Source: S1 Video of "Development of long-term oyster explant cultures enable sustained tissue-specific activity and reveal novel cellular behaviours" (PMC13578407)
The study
The authors cut tissues (heart, visceral mass, mantle, gill, adductor muscle) from adult European flat oysters, Ostrea edulis, surface-sterilise them with dilute hypochlorite, keep them in one basal medium (L-15 mixed with artificial seawater, 20 °C, in the dark), and follow the tissues and the cells they release by live microscopy and histology.

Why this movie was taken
It goes with the description of whole-heart explants kept in culture and concerns the outer surface of the auricle, one of the heart's chambers. It is a single-panel, colour, transmitted-light live recording; no stain or fluorescent marker is mentioned, so colours report no label. The large dark body is presumably the explant, with culture medium around it. Exact culture age (probably months), microscope, frame interval, playback speed and scale are not given; no clock or scale bar is visible in the frames supplied.

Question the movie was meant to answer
What, if anything, happens at the surface of the cultured heart tissue and in the medium next to it?

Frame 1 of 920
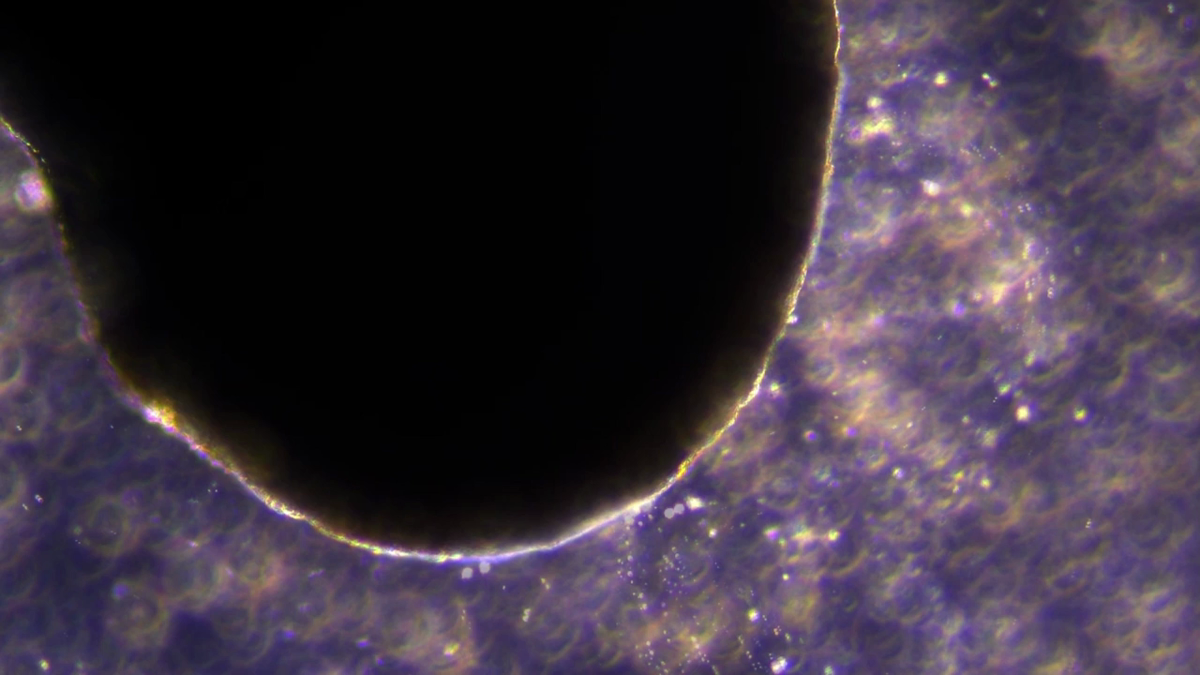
This is probably an auricle from a flat oyster heart, kept alive as an explant without blood flow, nerve input or the rest of the animal. In the oyster, thin-walled auricles collect haemolymph from the gills and contract to fill the ventricle. Their wall is a loose mesh of muscle strands and haemolymph spaces, with haemocytes passing through it. In bivalves generally, an epithelium covers the side facing the pericardial cavity, and it often carries filtering podocytes and pigmented pericardial gland cells. The recording asks whether this outer surface is still active: whether the wall contracts, releases cells or moves the fluid beside it, for instance with cilia.

At the start the tissue keeps a smooth, rounded, unbroken border, with no visible fraying or outgrowth of cells. Its thickness, perhaps with some pigment, blocks the light, so only the thin rim can be read. A few small round bodies, possibly haemocytes or shed cells, lie against the lower margin, and a larger one sits in the indentation on the opposite flank. Fine particles are concentrated in the medium off the lower margin, some in pairs or short rows. These could be moving particles caught in blended exposures, but one frame cannot establish flow, beating or viability. The blurred rings beyond are probably out-of-focus cells or debris.

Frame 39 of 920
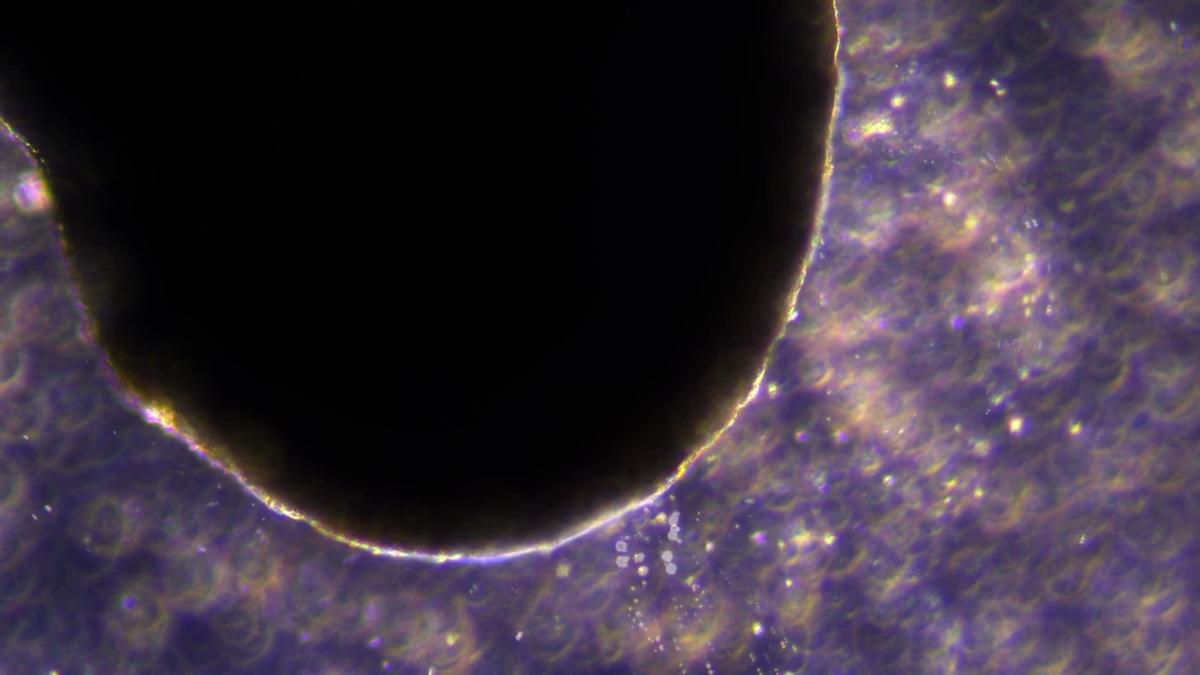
The medium beside the auricle is moving while the wall stays still, so a contracting wall is an unlikely driver over this interval. The rim keeps its outline, yet round, cell-sized bodies shift off the lower margin, and the body that sat farther along it has left. My earlier note placed these bodies against the tissue, but they are evidently loose, whereas the larger body in the opposite indentation has stayed put. Moving bodies show as matched pairs lying along their direction of travel, so each pair is probably one cell caught twice in a blended exposure, and wider spacing means faster flow.

Farther out, particles drift slowly in different directions: outward beside the upper flank, and along the flank and slightly back toward the explant lower down. That suggests curved flow rather than uniform drift of the dish. Cilia on the surface epithelium could drive it, but none can be resolved, and convection or residual disturbance remains possible.

The bodies are probably haemocytes or shed cells being carried. Their release from the wall is not seen.

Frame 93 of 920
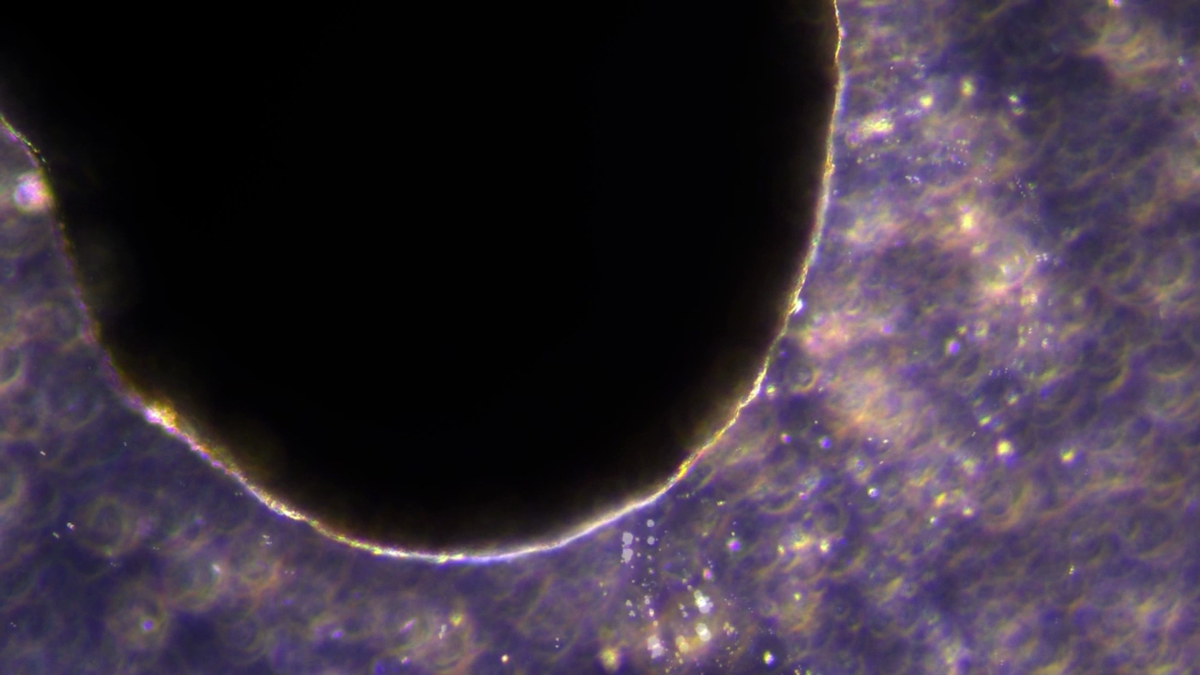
The medium still flows past a quiet auricle wall, and this interval shows that the strongest transport is a local stream leaving the lower margin. The cluster of round bodies from the previous note moves steadily away from the tissue, several times farther than particles off the flank. Fresh bodies appear right at the margin partway through, then follow the same path outward. They could be haemocytes or shed cells leaving the wall, or cells swept along it into focus; no detachment is resolved.

Flank particles keep turning downward and slightly back toward the explant, while some small bodies close to the rim barely move. Such uneven flow argues against whole-dish drift. Ciliated cells drawing fluid along the surface and expelling it where currents meet would fit, but no cilia are resolved, and convection is not excluded.

Brief pauses affect all moving particles together, so they probably reflect repeated video frames rather than intermittent beating.

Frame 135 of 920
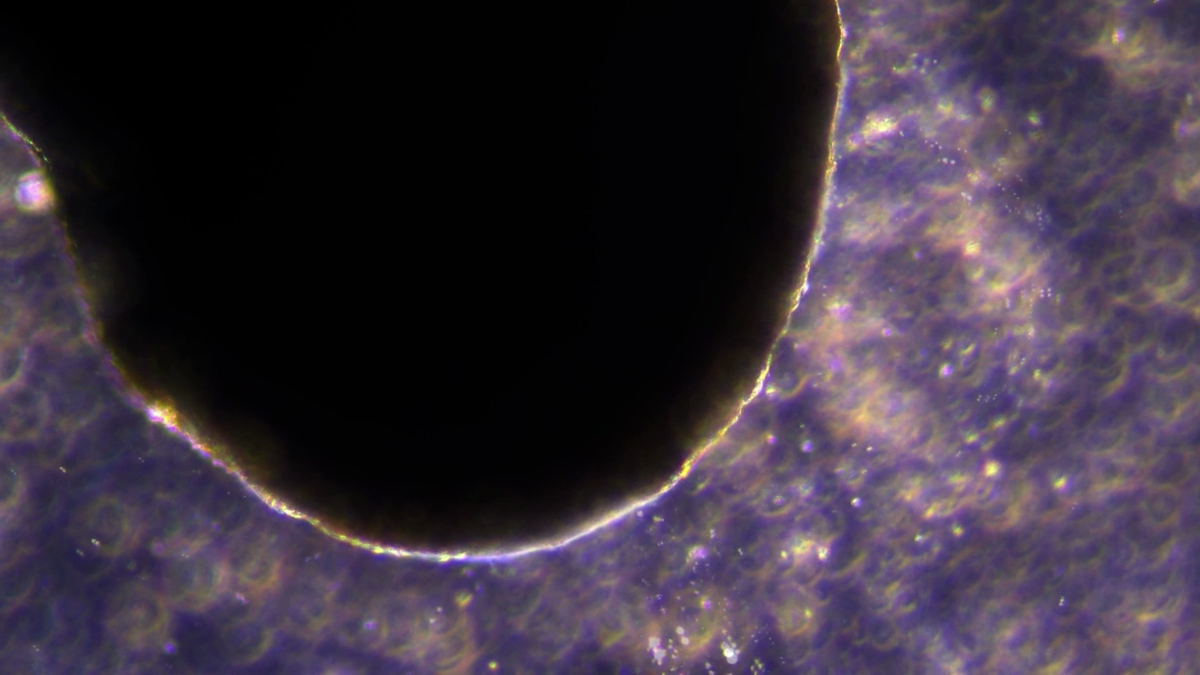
The auricle appears to sit in a circulating current, and this interval shows what may feed the outgoing stream. Round bodies in the gap between the lower margin and the flank move sideways toward the stream's base, fastest close to it, while the stream keeps carrying its clusters away from the wall. Farther out, flank bodies still drift down and slightly inward. Medium is therefore probably being drawn in to replace what leaves.

A fresh group of smaller bodies appears beside the lower margin midway, but its detachment from tissue is not resolved, so cells swept into focus fit as well as shedding. One body near the rim does not move, consistent with being stuck to the surface, while a small bright spot on the flank rim creeps along it, away from the stream. Ciliated epithelium could produce both surface transport and inflow, though no cilia are visible and convection remains possible. The wall itself shows no contraction.

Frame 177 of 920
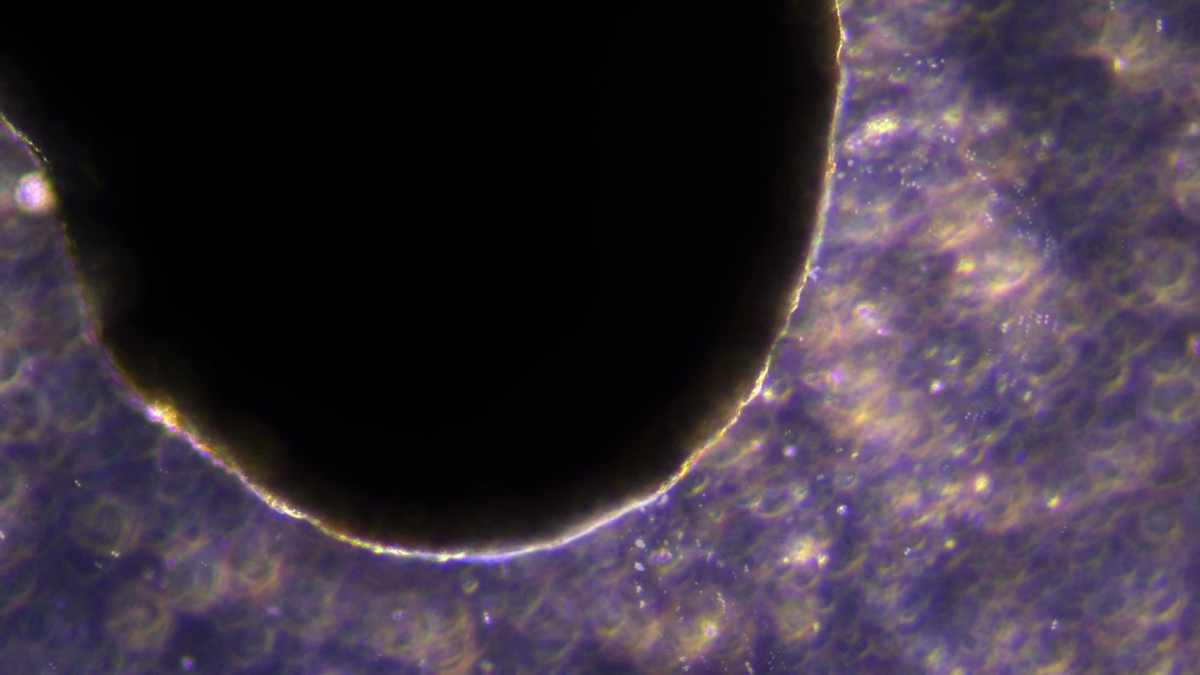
The auricle surface now appears to sit in two-sided circulation, with medium leaving and returning along different parts of the wall. The lower stream has carried its big clusters out of view, and a looser line of small bodies has replaced them beside the margin. Bodies on the opposite side of that margin drift toward the stream's base, as do those from the flank gap, so replacement fluid probably arrives from both directions.

Beside the upper flank, fresh small bodies appear near the wall and others move outward and down, while larger ones farther down the flank curve back inward. This looks like a recirculating eddy, which favours a local pump at the surface, such as patches of ciliated epithelium, though convection can also form eddies and no cilia are resolved. The bright spot on the flank rim keeps creeping away from the stream. The wall still does not contract, and no cell is seen detaching from it, so the new bodies may be recirculated rather than freshly shed.

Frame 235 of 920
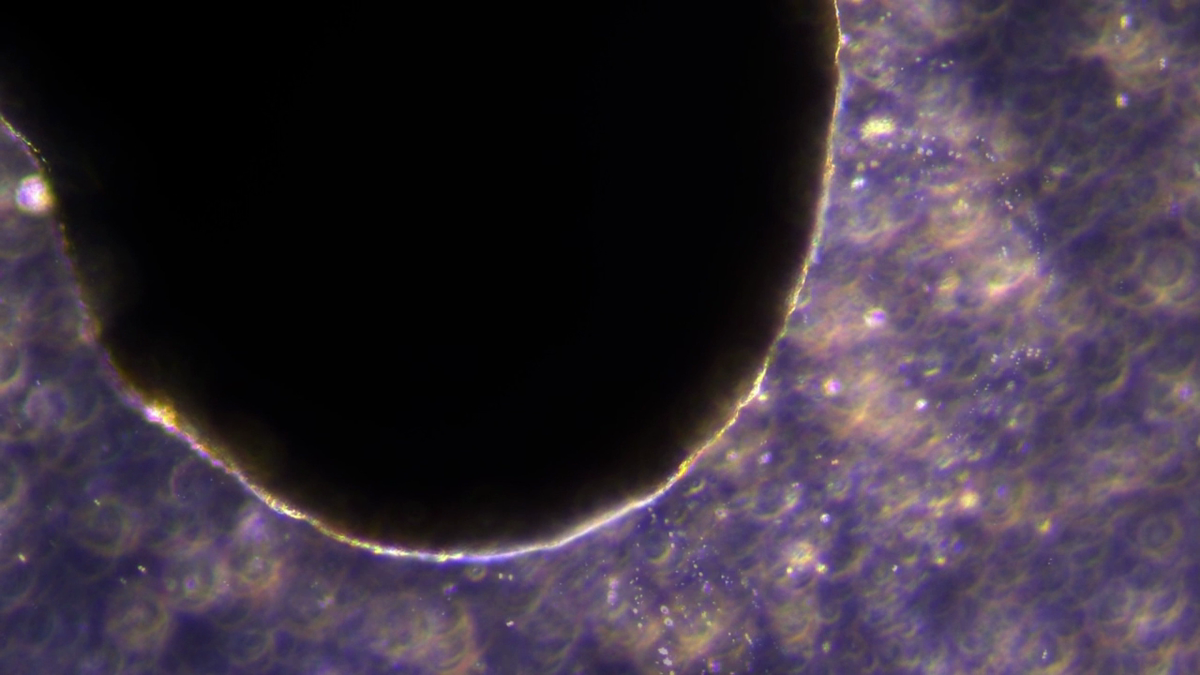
The bright spot that had been creeping along the auricle's flank rim since the start lifts off the wall here and joins the current, so a body clinging to the surface has been released into the medium. It first stands out from the rim, then lies just outside it, and then travels up beside the wall as a pale body, leaving no spot behind. Its speed jumps more than tenfold as it lifts free, then falls quickly as it moves outward. That would happen if a body held or dragged along the surface escaped into a fast layer of fluid. It could be a haemocyte or loosely attached cell; whether it came from the tissue is not shown.

Its path also reveals a return limb of the flow along the wall. Bodies farther out keep passing along the flank and curving inward, while those lower down move toward the base of the stream. The incoming medium therefore probably meets the wall and splits, part going up the flank and part feeding the stream.

Fast motion next to the wall strengthens the case for ciliated epithelium, though no cilia are resolved and convection remains possible. The stream still carries small bodies outward. The wall shows no contraction, and the body in the indentation stays put.

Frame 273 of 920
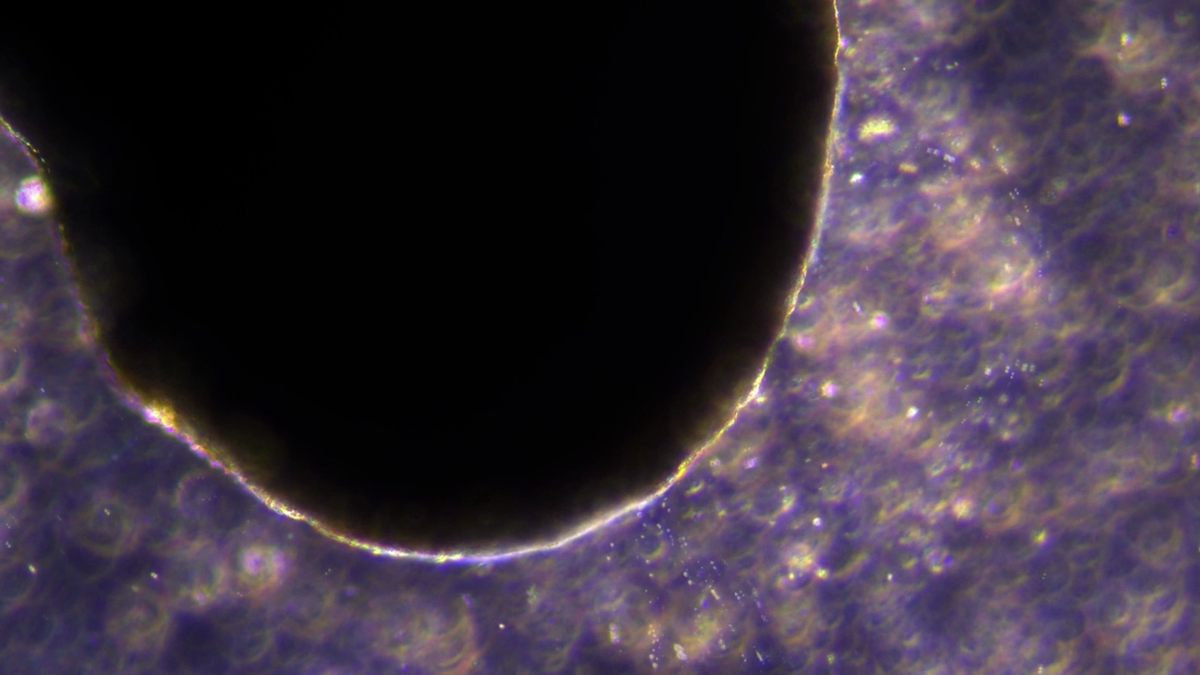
The circulation beside the auricle looks more complete, because this interval shows fluid turning outward where the near-wall flow slows. The pale body that lifted off the flank has almost stalled, while slightly farther up and out, small bodies move briskly away from the tissue. More distant bodies pass on toward the lower flank, and a cluster lower down curves back inward. Near the mid-flank, a small body, drawn out by its own motion, moves up and toward the wall as a rounder neighbour edges the other way, so flow probably differs sharply with depth or distance from the surface. Patches of ciliated epithelium could produce such shear, but no cilia are resolved and convection remains possible.

On the other side of the stream, a larger round body moves away from the lower margin and comes into focus, while smaller ones farther along drift toward the stream and outward. The earlier picture of simple inflow there needs qualifying. The larger body was already free, so shedding is not shown. The wall remains smooth and still.

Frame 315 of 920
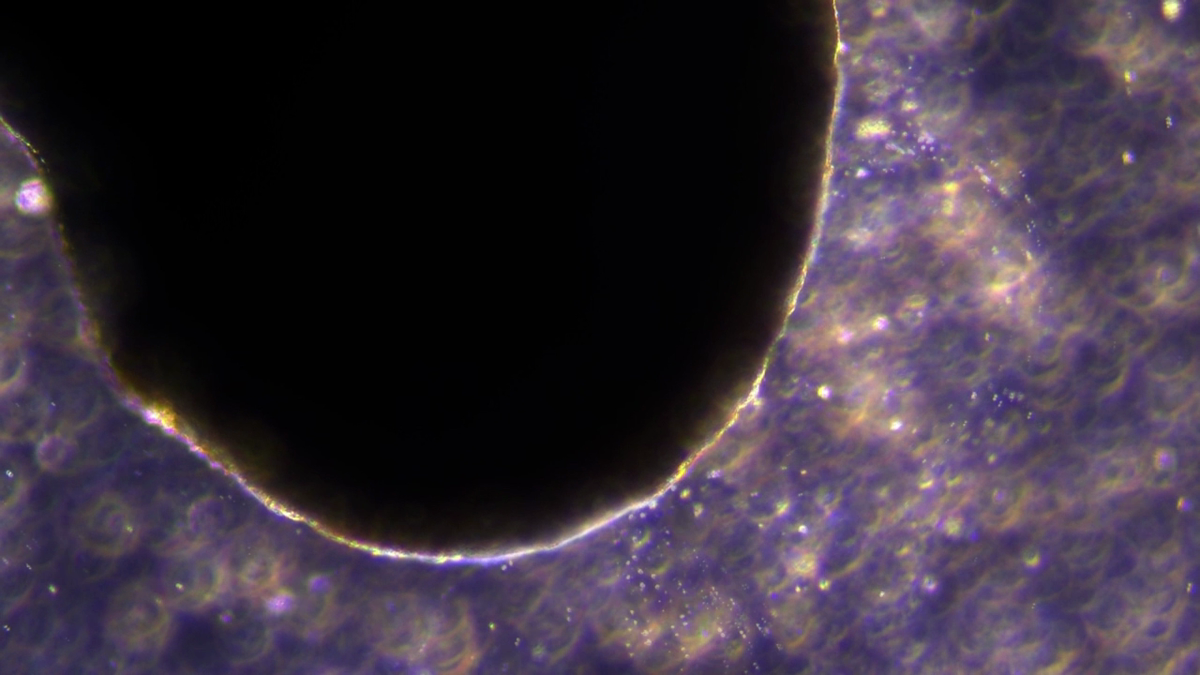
The auricle's surroundings still circulate along nearly the same routes as before, so the current is being sustained, which makes a leftover disturbance less likely. A fresh group of small round bodies, perhaps haemocytes, comes into view at the upper flank, between the stalled pale body and a larger bright body that has stayed there since the start. Farther out, strings of similar bodies continue outward and bend round, tracing the turn of the eddy. More distant bodies pass together toward the lower flank, and the lower flank cluster creeps along and inward.

Near the mid-flank, the small moving body climbs toward the wall before fading, while its rounder neighbour moves outward. Opposite travel so close together points to flow layered in depth, as a ciliated surface could produce, although no cilia are resolved and steady convection could also persist.

Below, small bodies gather by the margin at the stream's base while finer ones leave in it. On its far side, the larger body keeps moving away from the tissue and toward the stream. The wall neither contracts nor visibly sheds cells, so the newcomers may be recirculated.

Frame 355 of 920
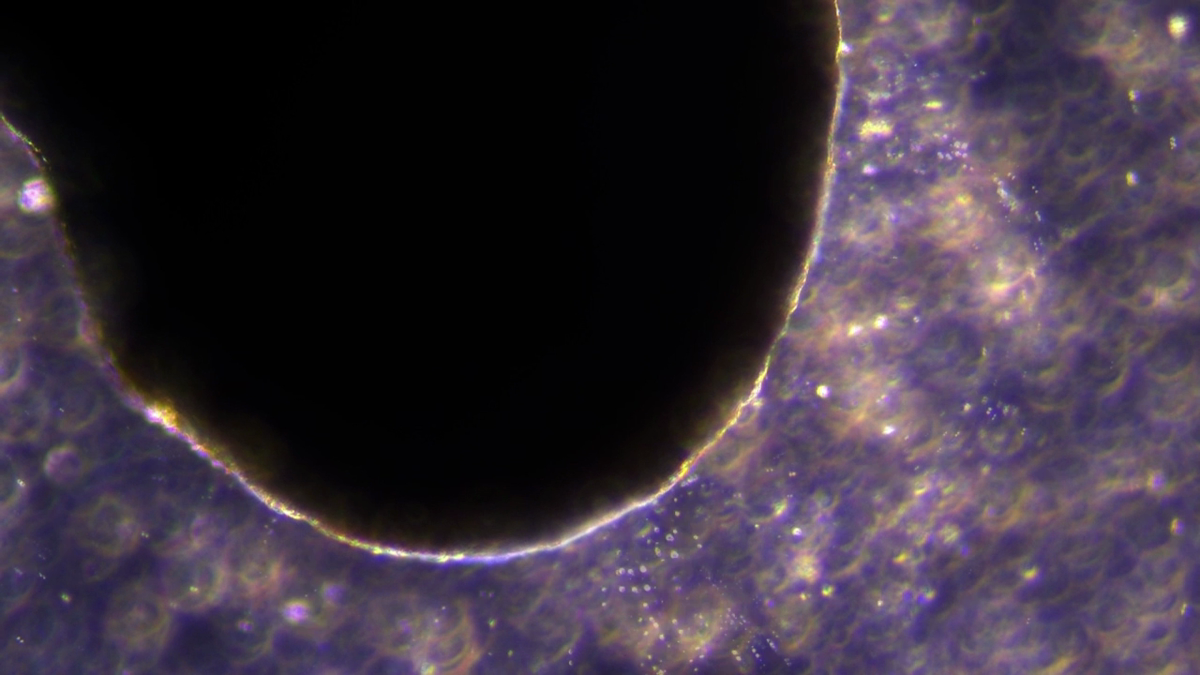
The current carries free bodies passively, as clusters keep their arrangement while travelling. The small bodies that had appeared beside the upper flank move outward and round as a group, and the string ahead bends with little change in spacing. More distant bodies pass together toward the lower flank, and the lower flank cluster drifts slightly inward. If these are haemocytes, their own crawling would not explain this: in bivalves generally, they crawl on surfaces but do not swim.

At the stream's base, bodies that had gathered by the margin now leave in looser rows, and the double images of each body lie farther apart, probably because the flow speeds up away from the wall. The larger body across the stream, with its smaller neighbours, continues toward it and outward. A few mid-flank bodies hardly move, so they may lie in slack fluid or on the dish.

The wall stays still and intact. Sustained, wall-associated routes still suit ciliated epithelium, but no cilia or detaching cells are resolved, and convection remains possible.

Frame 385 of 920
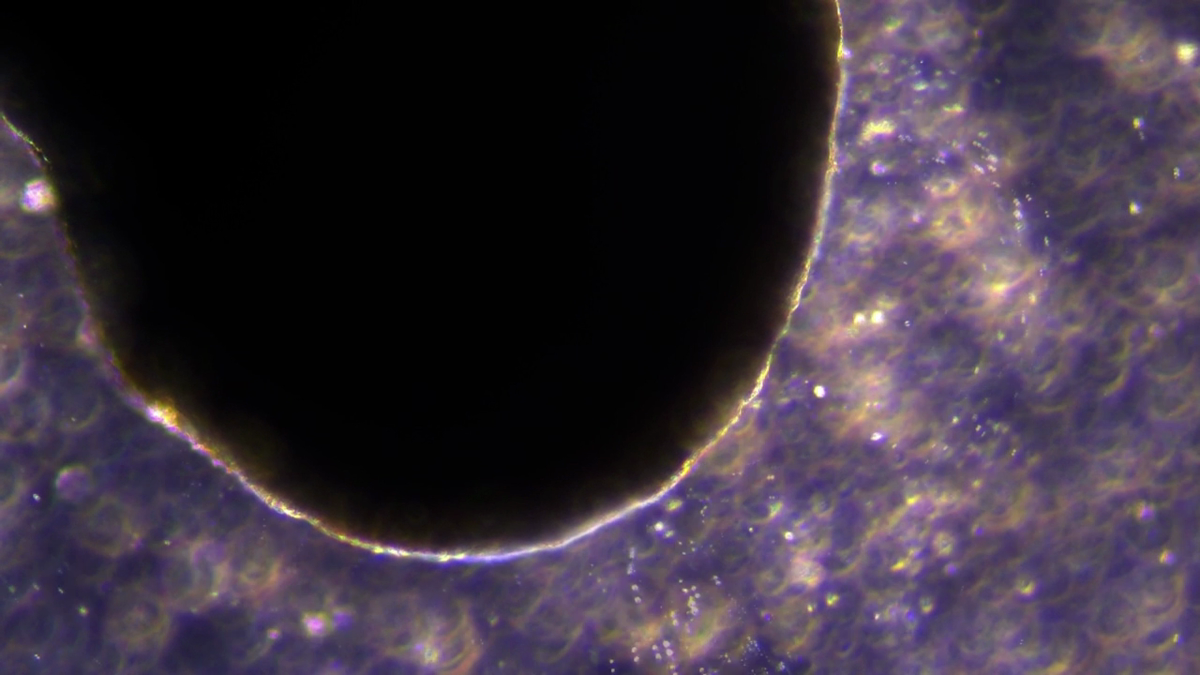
The current keeps loading the outgoing stream from beside the auricle's lower wall. A round body, blurred next to the margin at first, sharpens into a bright one while moving only slightly outward, and a short column of small bodies appears just beyond it. Older groups meanwhile travel well away from the tissue. Fluid is probably slow against the wall and faster farther out, with bodies also changing depth, so the sharpening body was already there and need not be newly shed.

On the mid-flank, two neighbouring bright bodies close on each other, one edging outward and up, the other slightly inward, while a body below slides toward the wall and down. This again suggests layered flow. The outer eddy continues its turn, and the larger body across the stream moves outward toward it.

The wall stays intact and still. Ciliated epithelium remains a plausible pump, but no cilia are resolved and convection is not excluded.

